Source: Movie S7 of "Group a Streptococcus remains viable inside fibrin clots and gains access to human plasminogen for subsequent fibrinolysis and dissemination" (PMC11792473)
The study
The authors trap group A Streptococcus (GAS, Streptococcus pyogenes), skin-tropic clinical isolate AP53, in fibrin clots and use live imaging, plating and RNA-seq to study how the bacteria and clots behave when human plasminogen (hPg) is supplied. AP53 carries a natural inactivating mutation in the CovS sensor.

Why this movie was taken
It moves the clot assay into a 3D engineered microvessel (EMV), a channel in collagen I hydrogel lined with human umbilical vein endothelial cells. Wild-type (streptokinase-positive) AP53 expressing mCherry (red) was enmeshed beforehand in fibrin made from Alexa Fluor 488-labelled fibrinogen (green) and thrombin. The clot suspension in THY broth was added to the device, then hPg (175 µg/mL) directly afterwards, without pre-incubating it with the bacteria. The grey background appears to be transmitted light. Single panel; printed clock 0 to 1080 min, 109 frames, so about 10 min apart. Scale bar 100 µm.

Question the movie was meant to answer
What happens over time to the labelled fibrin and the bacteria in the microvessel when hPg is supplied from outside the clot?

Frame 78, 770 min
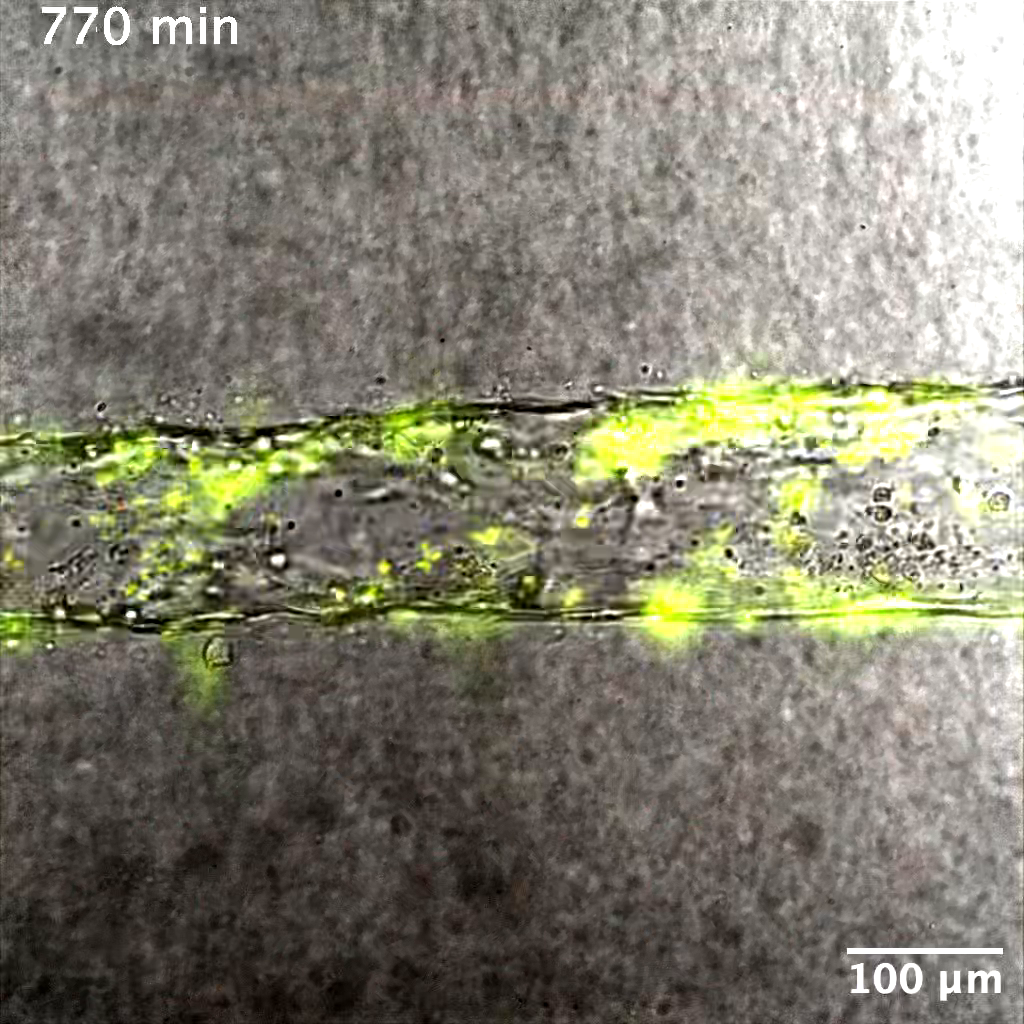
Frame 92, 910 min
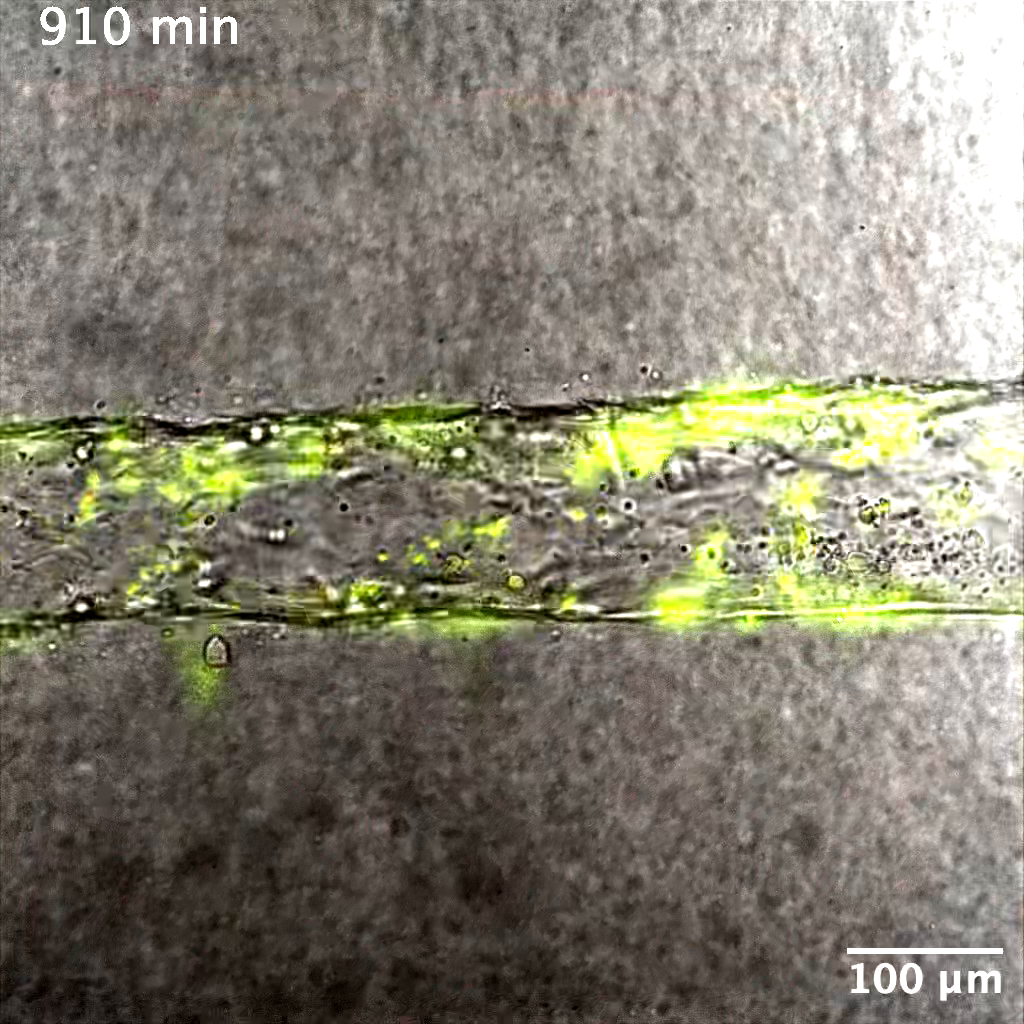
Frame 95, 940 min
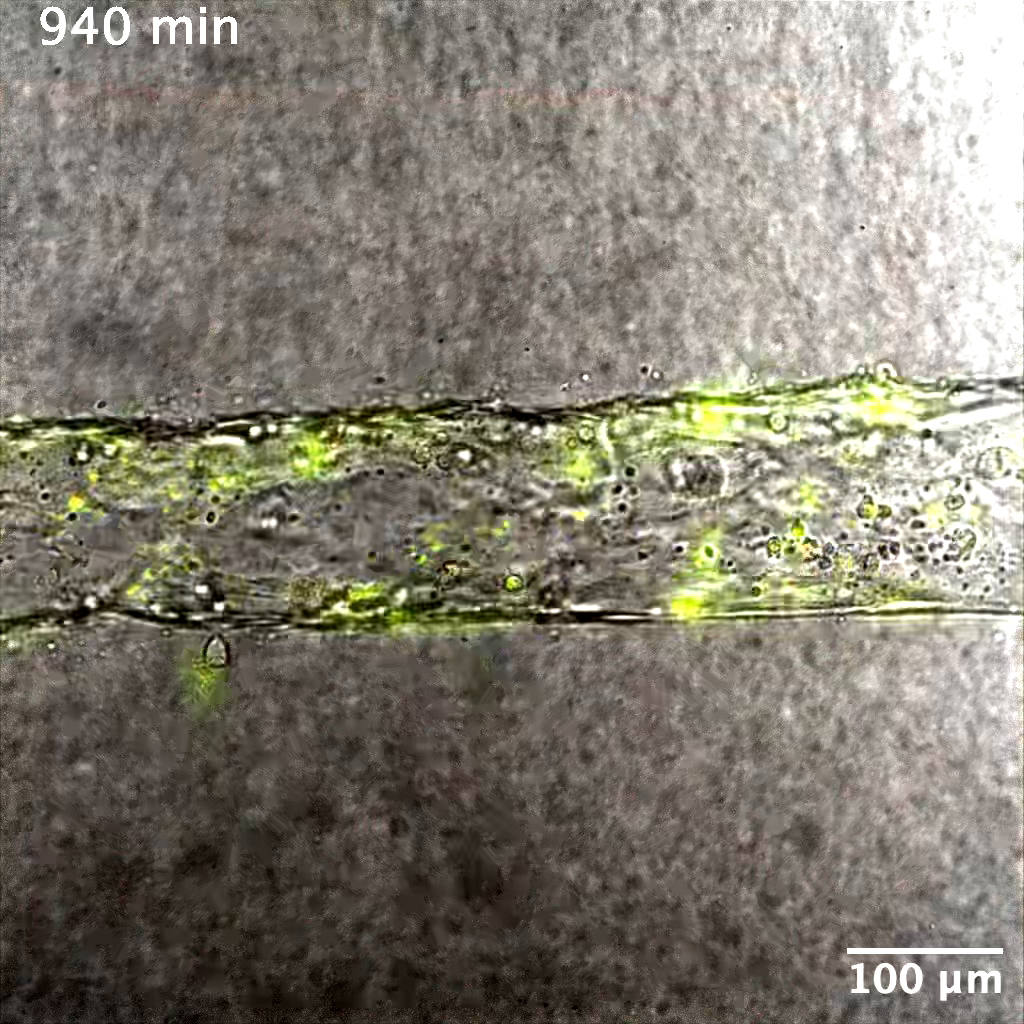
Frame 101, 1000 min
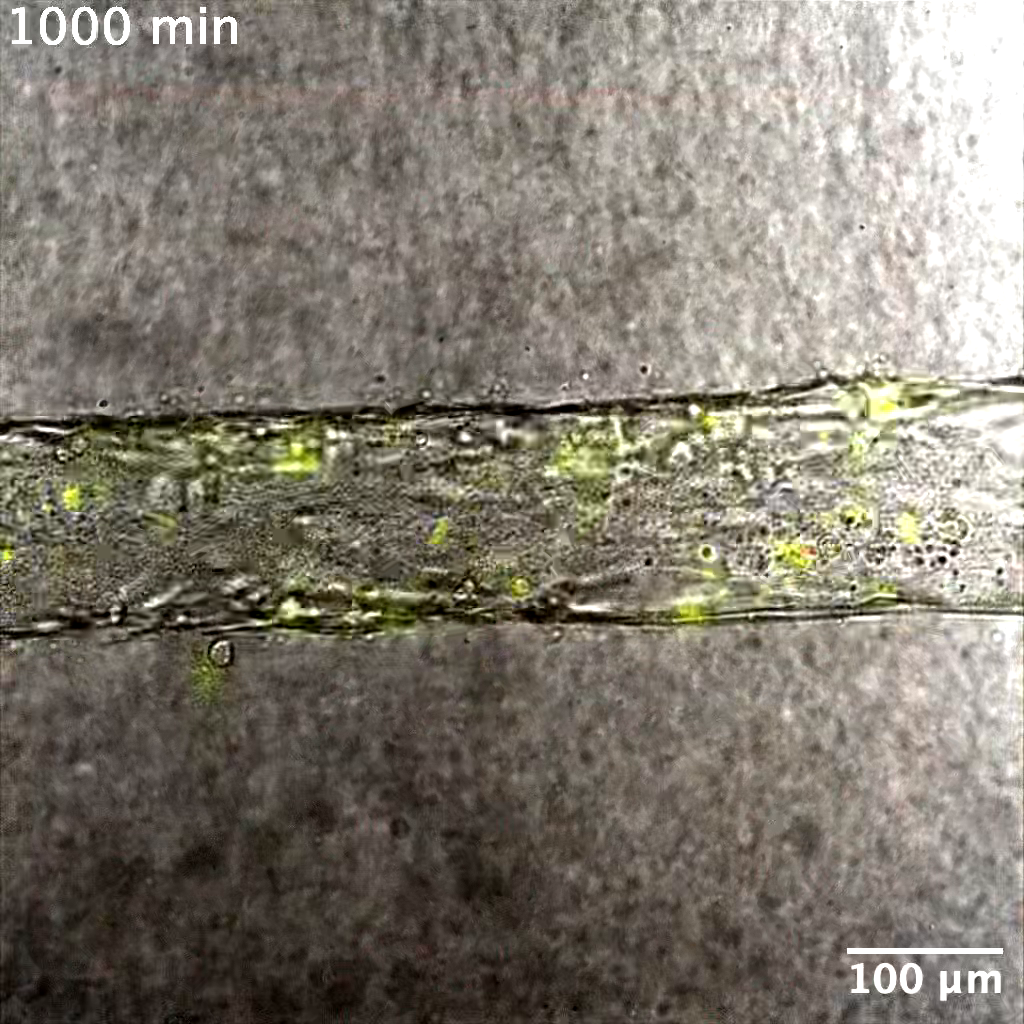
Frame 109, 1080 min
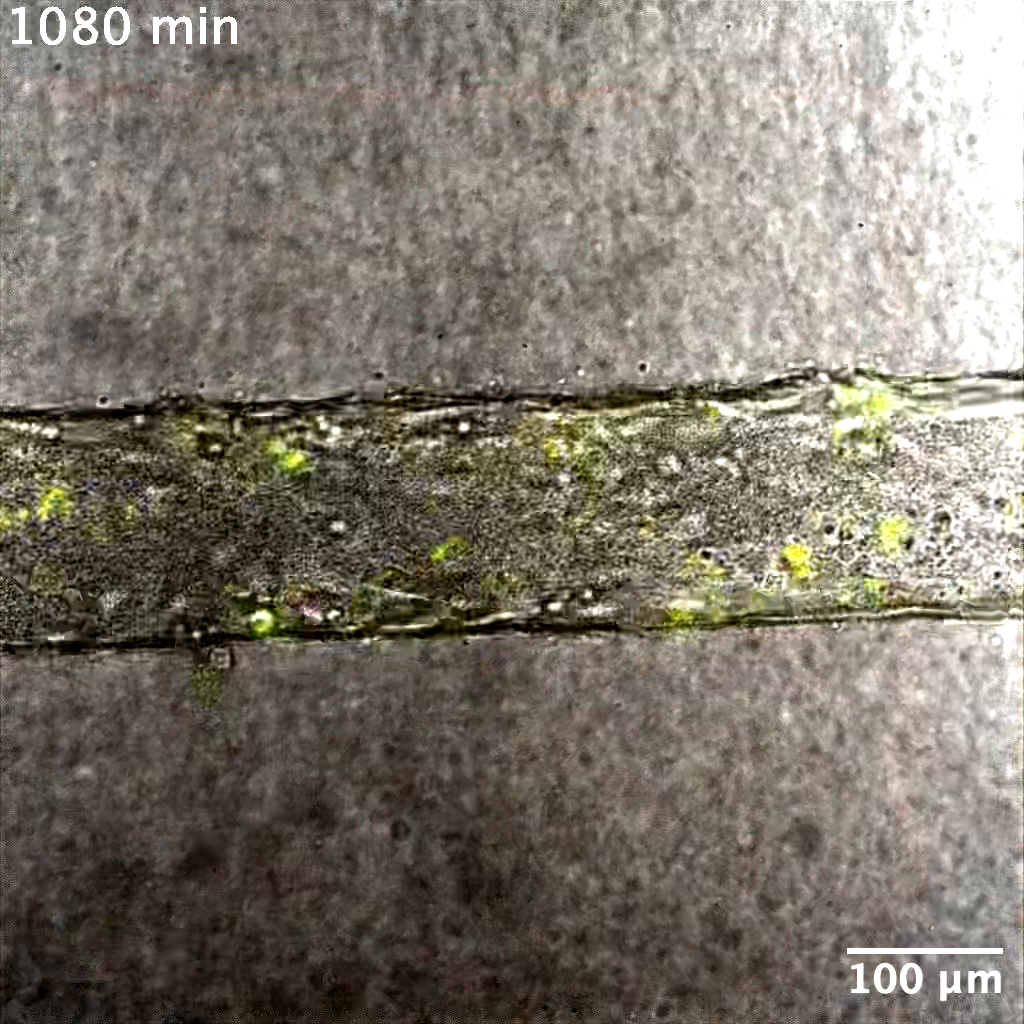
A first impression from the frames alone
Separate fibrin deposits collapse almost together within about 30 min after a 15 h lag. Seen: the dense clot keeps its label to about 920 min. It breaks into patches by 940 min and is a small remnant by 950-960 min, while fibrin elsewhere along both walls fades in the same interval. Smaller deposits began to wane only slightly earlier, at about 870-910 min. Inference: lysis set by the few bacteria trapped in each clot should start at scattered times and spread outward from foci. Near-simultaneous loss points to a threshold shared through the lumen fluid, such as streptokinase from an unseen planktonic population or positive feedback in plasmin formation. Known: partly cut fibrin exposes lysines that bind more plasminogen. An alternative is slow internal weakening of all clots until they fail together.

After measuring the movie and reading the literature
Most fibrin clots dissolve together after 15 hours
In one lab-made blood vessel, clots holding strep bacteria stayed largely intact for about 15 hours, then six of nine separate deposits reached half-loss within about 13 minutes of each other, for a reason the movie does not show.

Group A Streptococcus escapes fibrin by secreting streptokinase, which turns human plasminogen into fibrin-cutting plasmin. The first reader saw separate fibrin deposits in a model vessel vanish almost together after 15 hours, and proposed a threshold shared through the vessel's fluid. The event is real; its cause is untested. No file contains a plasmin probe, a bacteria-free clot in the same vessel, or a repeat of this condition.

Counted by deposit, 6 of 9 reach half-loss between 929 and 942 min; the others are at 912, 950 and 965. Across 105 tiles the interquartile range is 930-940 min, with no trend along or across the vessel, nor with depth in the big clot. Bright fibrin area falls from 57,104 to 8,908 px between 920 and 960 min while the gel background stays steady and cells stay sharp. The start is not shared: 80%-left times run from 864 to 948 min across deposits, and saturation may hide earlier loss in the big clot.

The other two microvessels also plateau and then lose fibrin, but only this one shows tight, position-independent timing. With free bacteria (S6) half-loss centres on 299 min and varies with position; with plasminogen pre-incubated (S8) it centres on 1019 min and varies across the vessel, one S8 clot going edge-first. Those results count against a simple well-mixed threshold. A dish clot (S2) also fails abruptly, 16 of 16 tiles at 240-270 min, so abruptness needs no special vessel explanation.

A shared plasmin activity in the lumen is still my first choice, at about 45%. The tight ending and the late loss of the single deposit outside the lumen fit it. Against it, the fine grain that I read as free bacteria rises only at 960-980 min, during or after the fall, and only weakly beside the big clot. A common internal clock in like-prepared clots (30%) and a chain reaction from the first clot to fail (18%) remain open at 10-minute sampling. Endothelial activators are unlikely: mutant-strain stills keep their fibrin.

The paper states lysis at about 18 h; Fig 9 jumps from 720 to 1080 min, and the supplement adds only the caption. Latency and rapid clot lysis by this strain (PMC8230121), escape by plasminogen activation (PMC5038080), fast bulk lysis by dense bacteria (PMC12660259) and lysis fronts (PMC5501595) are known. What is left is clot-by-clot timing in one vessel: a modest extension. Mixing bacteria-free and bacteria-laden clots would decide the cause.

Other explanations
1. Same clock in every clot (same preparation, slow internal weakening, then abrupt network failure). About 30%. For: slow early decline of several deposits; abrupt loss occurs within one dish clot, S2, 16 of 16 tiles at 240-270 min, so abruptness needs no shared lumen. Against: deposits of very different size reach half-loss within a frame or two. Bacterial load per clot was not measured and the red channel cannot give it.
2. Chain reaction: the first clot to fail (lower clot, 912 min) releases bacteria, streptokinase or plasmin that finish the rest. About 18%. For: order of events, grain follows; spatial order in S6 and S8. Against: no front in S7 at 10 min sampling. A form of shared fluid; not separable here.
3. Endothelial tPA or uPA. About 2%. Against: mutant stills and text.
4. Focus, drift, exposure, bleaching or codec artefact. About 1%. Against: checks. Loosened fragments drifting away as the last step is not excluded.
Remaining about 4%: a mixture or something not considered.

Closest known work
Nearest opened: PMC11792473 (source): the same movie's delayed, streptokinase-dependent lysis; it does not give the near-common half-loss of separate deposits. That timing is all that is left as new.
PMC8230121 (opened, passages): same strain, rapid fibrin clot dissolution with hPg in its abstract; a latency is stated for keratinocyte wound retraction (~8 h with bacteria and hPg v ~5 min with plasmin). No vessel, no comparison of separate clots.
PMC5038080 (opened, passages): streptococci escape saliva-plasma clots by activating plasminogen; dissolution by turbidity, prevented by chloramphenicol. Bulk measure.
PMC12660259 (opened, passages): GAS at 2x10^9 CFU/ml lyse plasma clots within 30 min. Bulk; no lag comparison.
PMC5501595 (opened, passages): lag then a moving lysis front with tPA, uPA or streptokinase in plasma; S7 shows no front at this sampling.
PMC5547096 (opening seen in search only): front from the clot edge when tPA is applied there.
In the 7 searches made I did not find clot-by-clot timing of bacterial fibrinolysis in one vessel.

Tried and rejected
Exposure, focus or codec cause in S7: rejected. Front along or across the S7 vessel: not found. Edge-inward loss in S7: not found in the big clot (rho 0.06) or overall (0.05, p 0.13); nor in the S8 arch (-0.12, p 0.07); found in the S8 lower clot (0.30, p 0.012, 69 sampled pixels), so the measure can detect one, on thin evidence. Measurements against the shared-fluid reading: S6 and S8 position trends, spread of starts, 3 of 9 outliers, grain not before the fall and weak at the big clot. S6 tile times are confounded by orange label. S6 and S8 neighbour tests were not significant (p 0.28, 0.06). Released label in the lumen: median green-blue rises only 14 to 15-19 (S7) and 1-2 to 3-4 (S8), unconvincing. S1: mean green rises to 139 at 300 min then drops to 94 by 340, and no tile passed the threshold, so it was not counted; S4 mean green falls 52 to 45 in its first step then only to 42, a crude no-collapse check.

